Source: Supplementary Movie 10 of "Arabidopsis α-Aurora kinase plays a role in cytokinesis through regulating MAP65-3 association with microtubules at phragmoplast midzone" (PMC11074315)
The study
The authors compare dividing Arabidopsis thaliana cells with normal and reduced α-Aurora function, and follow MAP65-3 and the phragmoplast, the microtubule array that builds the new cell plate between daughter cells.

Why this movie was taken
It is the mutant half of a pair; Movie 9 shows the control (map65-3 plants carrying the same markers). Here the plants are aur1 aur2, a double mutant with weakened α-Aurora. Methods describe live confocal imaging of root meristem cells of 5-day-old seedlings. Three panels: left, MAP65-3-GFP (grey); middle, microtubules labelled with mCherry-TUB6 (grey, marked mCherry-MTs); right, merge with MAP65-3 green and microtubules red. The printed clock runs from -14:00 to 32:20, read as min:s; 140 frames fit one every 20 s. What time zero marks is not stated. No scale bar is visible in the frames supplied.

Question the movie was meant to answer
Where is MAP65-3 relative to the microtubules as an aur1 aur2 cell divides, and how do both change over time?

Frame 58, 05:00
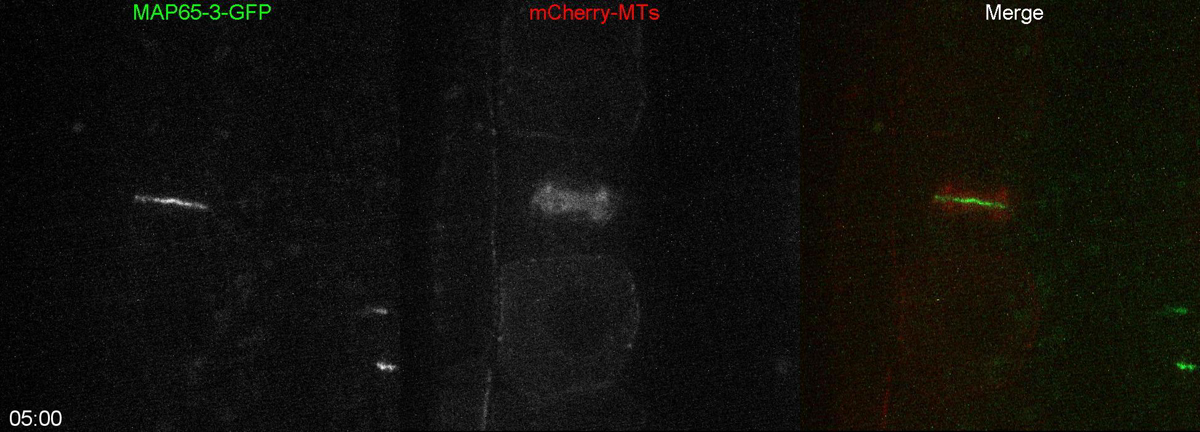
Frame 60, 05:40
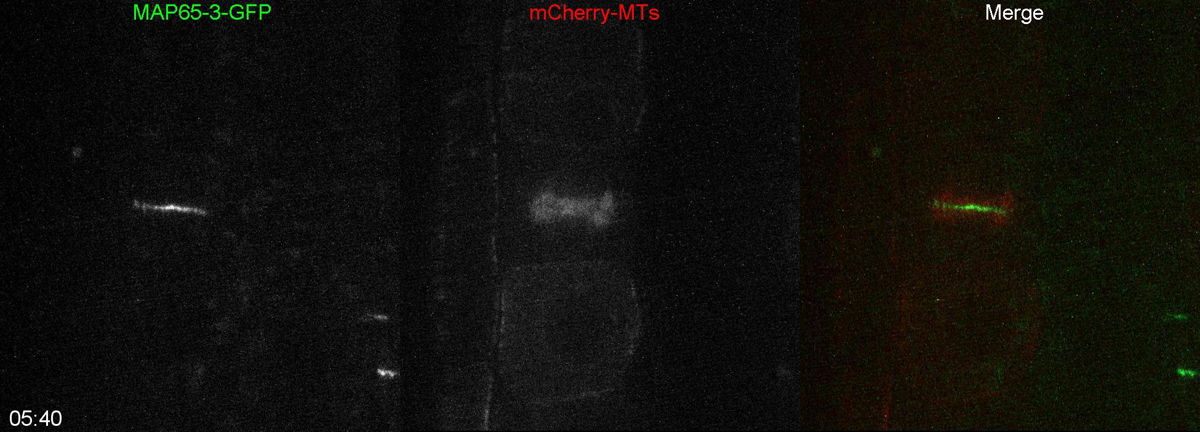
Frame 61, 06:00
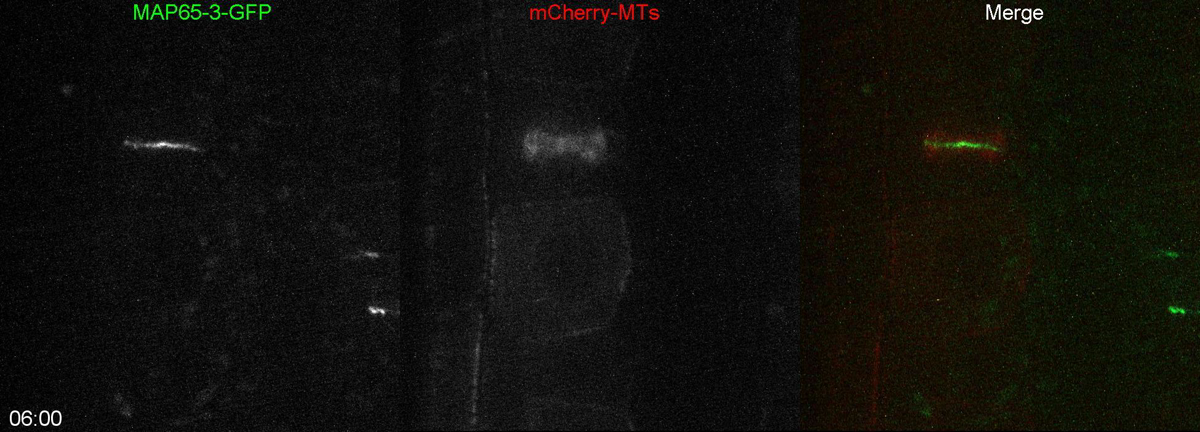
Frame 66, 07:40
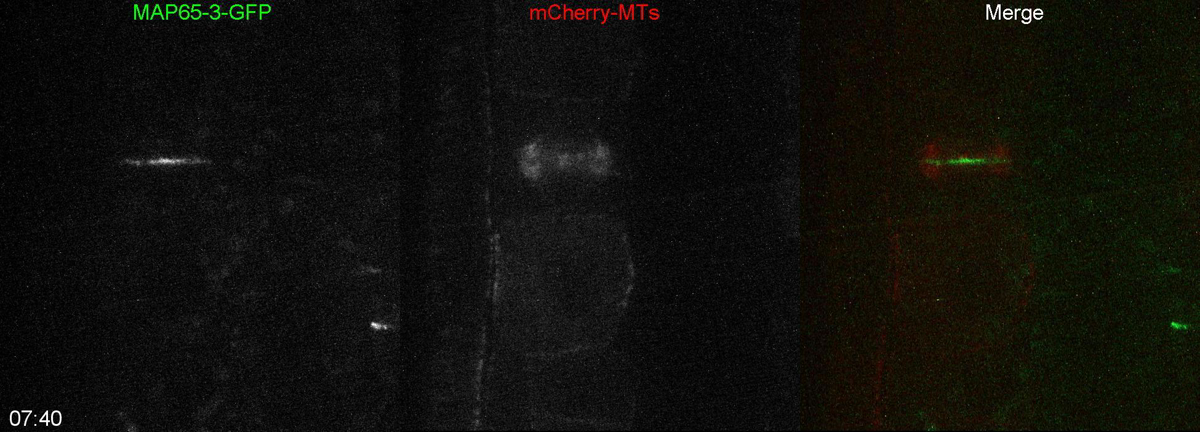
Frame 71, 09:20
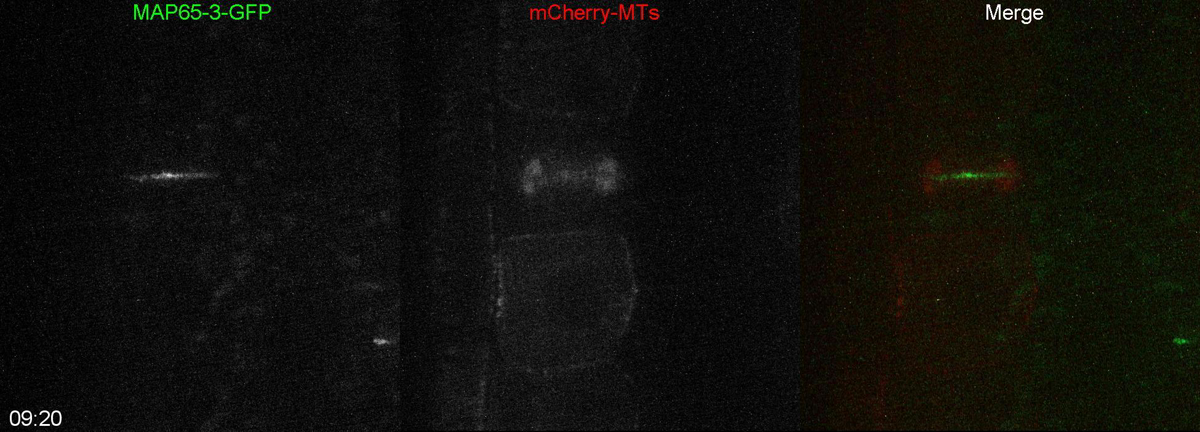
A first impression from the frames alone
New microtubules at the expanding edge stay poor in MAP65-3. Seen: the MAP65-3 line stops lengthening from about 03:40 to 06:00 while the microtubule array keeps widening. Later the line resumes but remains weak in the dense margins until about 20:00, whereas the control margins are rich in MAP65-3 according to the notes. Inference: edge arrays can be built and advance with few MAP65-3 cross-links, perhaps because the protein is sequestered centrally, or because alpha-Aurora also promotes loading at the edge. Unlabelled native MAP65-3 in this background might occupy the edge unseen.

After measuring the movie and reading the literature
Growing edge lacks MAP65-3 when Aurora is weak
In the one weak-Aurora Arabidopsis root cell filmed with both labels, the outward-growing rim of the microtubule array carries unusually little tagged MAP65-3 cross-linker until growth nearly stops, as the authors themselves report.

Tests that could not be run come first: no second aur1 aur2 cell with microtubules was available, and neither photoconversion nor aur1 aur2 map65-3 plants exist here. The cause is therefore not tested by these movies. One part of the first reader's claim failed: the MAP65-3 line does not stop lengthening. Between frames 54 and 60 it slows (2.25 against 6.43 px/min for microtubules), then keeps pace.

What is seen: plant cells divide by spreading a disk of microtubules, the phragmoplast, outward, and MAP65-3 cross-links its two halves. In 1 of 1 aur1 aur2 cell, on both sides, the outer rim is rich in microtubules but poor in MAP65-3. The MAP65-3 to microtubule ratio in the margins falls from 0.78 to about 0.3 at 8-18 min, while 1 of 1 control stays at 0.70-0.92. The result holds per side and at three edge thresholds. The rim is dim, not empty. A refocus near 22:00 makes the time of recovery uncertain.

The related movies mostly agree. Phospho-mimic DD marks both margins strongly and the plate ends in aur1 aur2. Non-phosphorylatable AA, in map65-3 plants, repeats the decline on the left (0.85 to about 0.25), but its right margin is poor from the start and later rises, so it is only partial support.

The likely cause, inferred from the paper's data, is slow exchange: recovery half-time is 263.5 s against 75.5 s in control, with similar values at late ring edges. A rough estimate from edge speed gives about 0.35 of full filling, against 0.37 observed in the mutant. The same estimate fails for AA (0.57 expected, about 0.28 seen on the left), so slow filling alone is not enough; protein held centrally may contribute. AA and DD argue against hidden native MAP65-3 as the explanation, but do not exclude it.

That the edge can advance with few cross-links is not shown. Native MAP65-3 is invisible in this plant, and rim speeds in four cells do not sort with rim label, whereas the paper's larger samples show slower expansion when Aurora or MAP65-3 phosphorylation is reduced.

The source paper already reports the effect: delayed movement to leading edges citing this movie, Fig. 4c-e, failure to bridge at the periphery, and 'less decorates its leading edge' in the review file. Fig. 5e shows bright late plate ends, so the deficit is temporary. Only the time course is added.

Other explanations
(1) Limited pool held in the centre (about 45% as a contributor; overlaps the main explanation): for, line GFP does not rise as margins fill (2886 at 20-22 min, 2502 at 30-32) and AA margins are poorer than filling alone predicts. Against, bleaching, refocusing and one plane prevent a mass balance. Missing test: photoconversion of the central pool; cannot be run.
(2) Unlabelled native MAP65-3 makes the rim look poor (about 10%): for, the transgene in aur1 aur2 sits on native protein. Against, the AA left margin shows the decline in map65-3 plants, and DD marks the ends in aur1 aur2. Missing test: aur1 aur2 map65-3 plants; residual protein in the allele not checked.
(3) Separate Aurora role in edge loading, or binding to other midzone proteins (about 15%): DD restores edge position in aur1 aur2, so most of the effect passes through MAP65-3 phosphorylation; BUB3.1 and Kinesin-12A also stay in the MT-poor centre (Supp. Fig. S5), which fits either view; reviewer raised this.
(4) Other MAP65s bridge edge MTs: untested.
(5) Focus, tilt or display (about 3% for the whole S10 effect): the within-line decline is seen on both sides. Tilt may explain the AA right margin.

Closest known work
PMC11074315 (source, opened): same movie, same effect, same mechanism. Left as new: only the time course and the finding that the line slows rather than stops.
PMC10355833 (SAC9, passages opened): MAP65-3 at the wild-type leading zone, mislocalised in sac9; different cause, no MT-rich MAP65-3-poor rim in the passages read.
PMC6421500 (review, passages opened): phosphorylation generally lowers MAP65 binding to MTs.
PMC9643714 (rice MAP65-3, passages opened): complementation of map65-3; no edge deficit in the passages read.

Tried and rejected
First profile script: row window cut the line at about frames 61-66 after the stage jump and gave a false dip; redone. A check output was truncated before most of S15, so DD was measured again. Late S9 and S14 values in a check discarded: threshold caught one margin. Pooled S14 margins hid a left/right difference; replaced by per-side values. Full stop of the line: rejected. Total GFP as mass balance: not used. My earlier statement that FRAP was only done elsewhere in the array was wrong: Supp. Fig. S4 bleached late ring edges.

